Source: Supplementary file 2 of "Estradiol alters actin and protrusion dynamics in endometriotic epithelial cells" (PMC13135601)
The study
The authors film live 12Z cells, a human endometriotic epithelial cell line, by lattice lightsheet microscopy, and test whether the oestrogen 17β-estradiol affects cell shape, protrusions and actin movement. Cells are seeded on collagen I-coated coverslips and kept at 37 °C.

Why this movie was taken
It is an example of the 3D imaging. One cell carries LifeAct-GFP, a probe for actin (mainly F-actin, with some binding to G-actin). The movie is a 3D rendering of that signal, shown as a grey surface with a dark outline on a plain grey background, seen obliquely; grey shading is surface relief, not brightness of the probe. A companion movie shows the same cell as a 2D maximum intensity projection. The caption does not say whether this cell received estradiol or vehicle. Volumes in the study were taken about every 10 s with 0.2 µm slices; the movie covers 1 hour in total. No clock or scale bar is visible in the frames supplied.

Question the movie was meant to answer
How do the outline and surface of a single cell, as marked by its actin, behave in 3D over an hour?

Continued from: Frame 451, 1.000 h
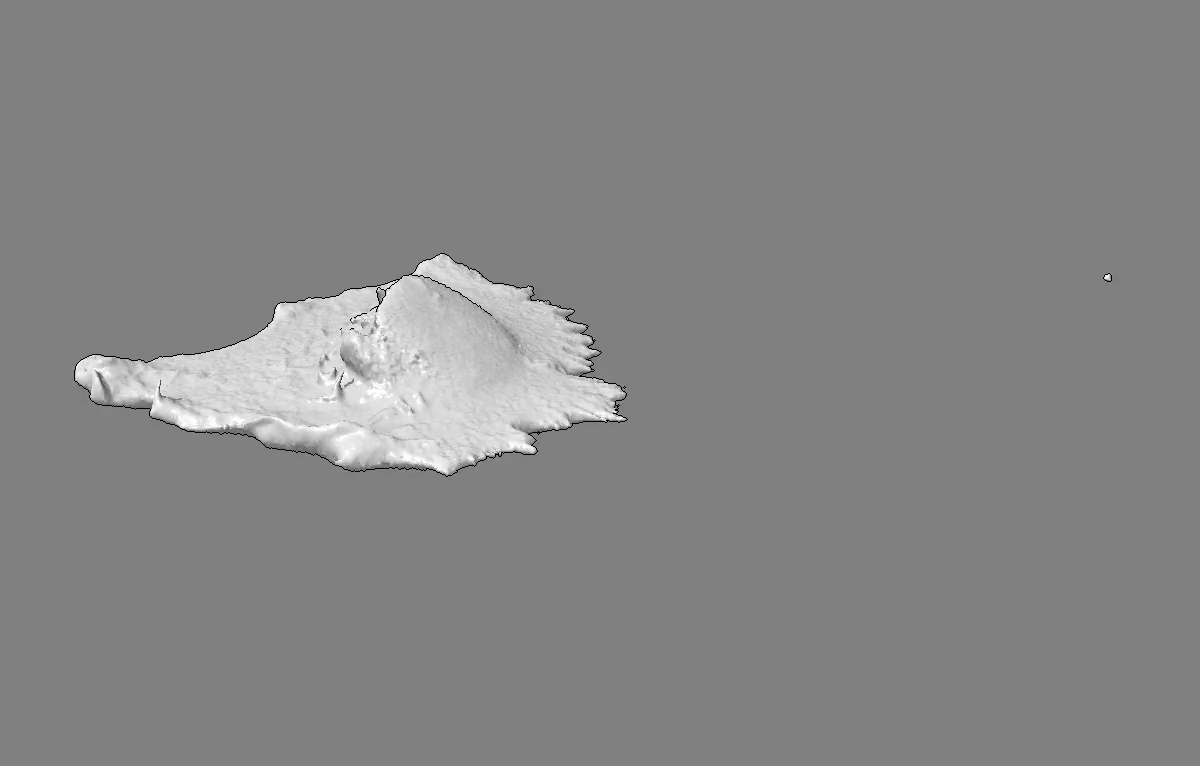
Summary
This 12Z cell continually reworks its edge. Probable Arp2/3-driven lamellipodia push out, adhesions to collagen hold some of them, and myosin II likely draws back those that fail. The cell began multipolar (0 h), spread a lamella on one side while the opposite flank retracted (by 0.140 h), lost that bias as both sides drew in (0.189 h), built a fan on the opposite flank (0.240 h), then became roughly bipolar (0.291 h). From about 0.40 h the fan collapsed and the body shifted toward the old lamella, paused by a failed lobe on the retracting flank before 0.613 h. The cell then compacted, and the old lamella extended a long, ruffling arm (about 0.81–1.00 h) while the rear became a comb of teeth.

The h values are frame labels. The companion movie's matching frames and clock show that frames are 10 s apart, so this recording spans about 75 minutes.

The cell migrated, but intermittently. Using the companion's scale, its centre moved about 28 µm, over 40% of its starting length, or roughly 0.4 µm per minute; the front gained about 25 µm and the rear 36 µm, while an isolated speck outside the cell drifted only about 1 µm. Footprint fell from about 2,700 to 1,600 µm² (near 0.76 h), then recovered to about 1,950.

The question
Largely answered for the outline: it changes from multipolar (0 h) to a broad sheet (0.140 h), a rounded, toothed shape (0.398 h), a compact cell with thick raised margins (smallest near 0.76 h), and an elongated cell with one leading arm and a toothed rear (1.000 h). Arms form and disappear within minutes, while the nucleus-bearing mound moves more slowly. The surface is less certain. Raised folds and upright spikes at the margin (0.613 h) are convincing relief, but the summit's pits and steps lie over the nucleus, where the companion shows weak LifeAct, so they are probably places where signal falls below the rendering threshold. The surface also omits fine actin: the companion shows many faint fibres, some with dotted ends, left on the collagen behind the retreating rear. Without a known treatment or comparison cell, the movie says nothing about estradiol.

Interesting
1. Rear retraction precedes the main front extension. Between 0.398 and 0.613 h the rear withdraws about 18 µm while the front gains about 3; from 0.687 h the front gains 16 µm. Lost rear adhesion might release tension or actin for the front. In Dictyostelium, a repellent likewise starts migration by myosin II-driven rear retraction, but there the front follows within seconds (PMC5863766). The order is fairly certain, the cause is not. Imaging paxillin with LifeAct, and locally releasing rear adhesions or activating RhoA there, would test it.

2. The summit's step and pits track the nucleus as it moves. The nuclear oval also looks narrower from above in the compact cell, and the dome is tallest then. A nucleus released from flattening could raise the surface, while patchy apical actin opens holes in it. Confidence is moderate for the position, low for the cause. A membrane marker and a nuclear label would separate these.

3. Margins look thin at 0.140 h but thick, folded and spiked by 0.613 h, with ruffling still present at 1.000 h. The companion's projected LifeAct also brightens as the cell shrinks, so thickening may simply follow contraction; weaker adhesion, a change in Rac or myosin activity, or phototoxicity could also contribute. The change is moderately certain, its cause unknown. Reduced light dose, different collagen densities and Rac or myosin inhibitors would help.

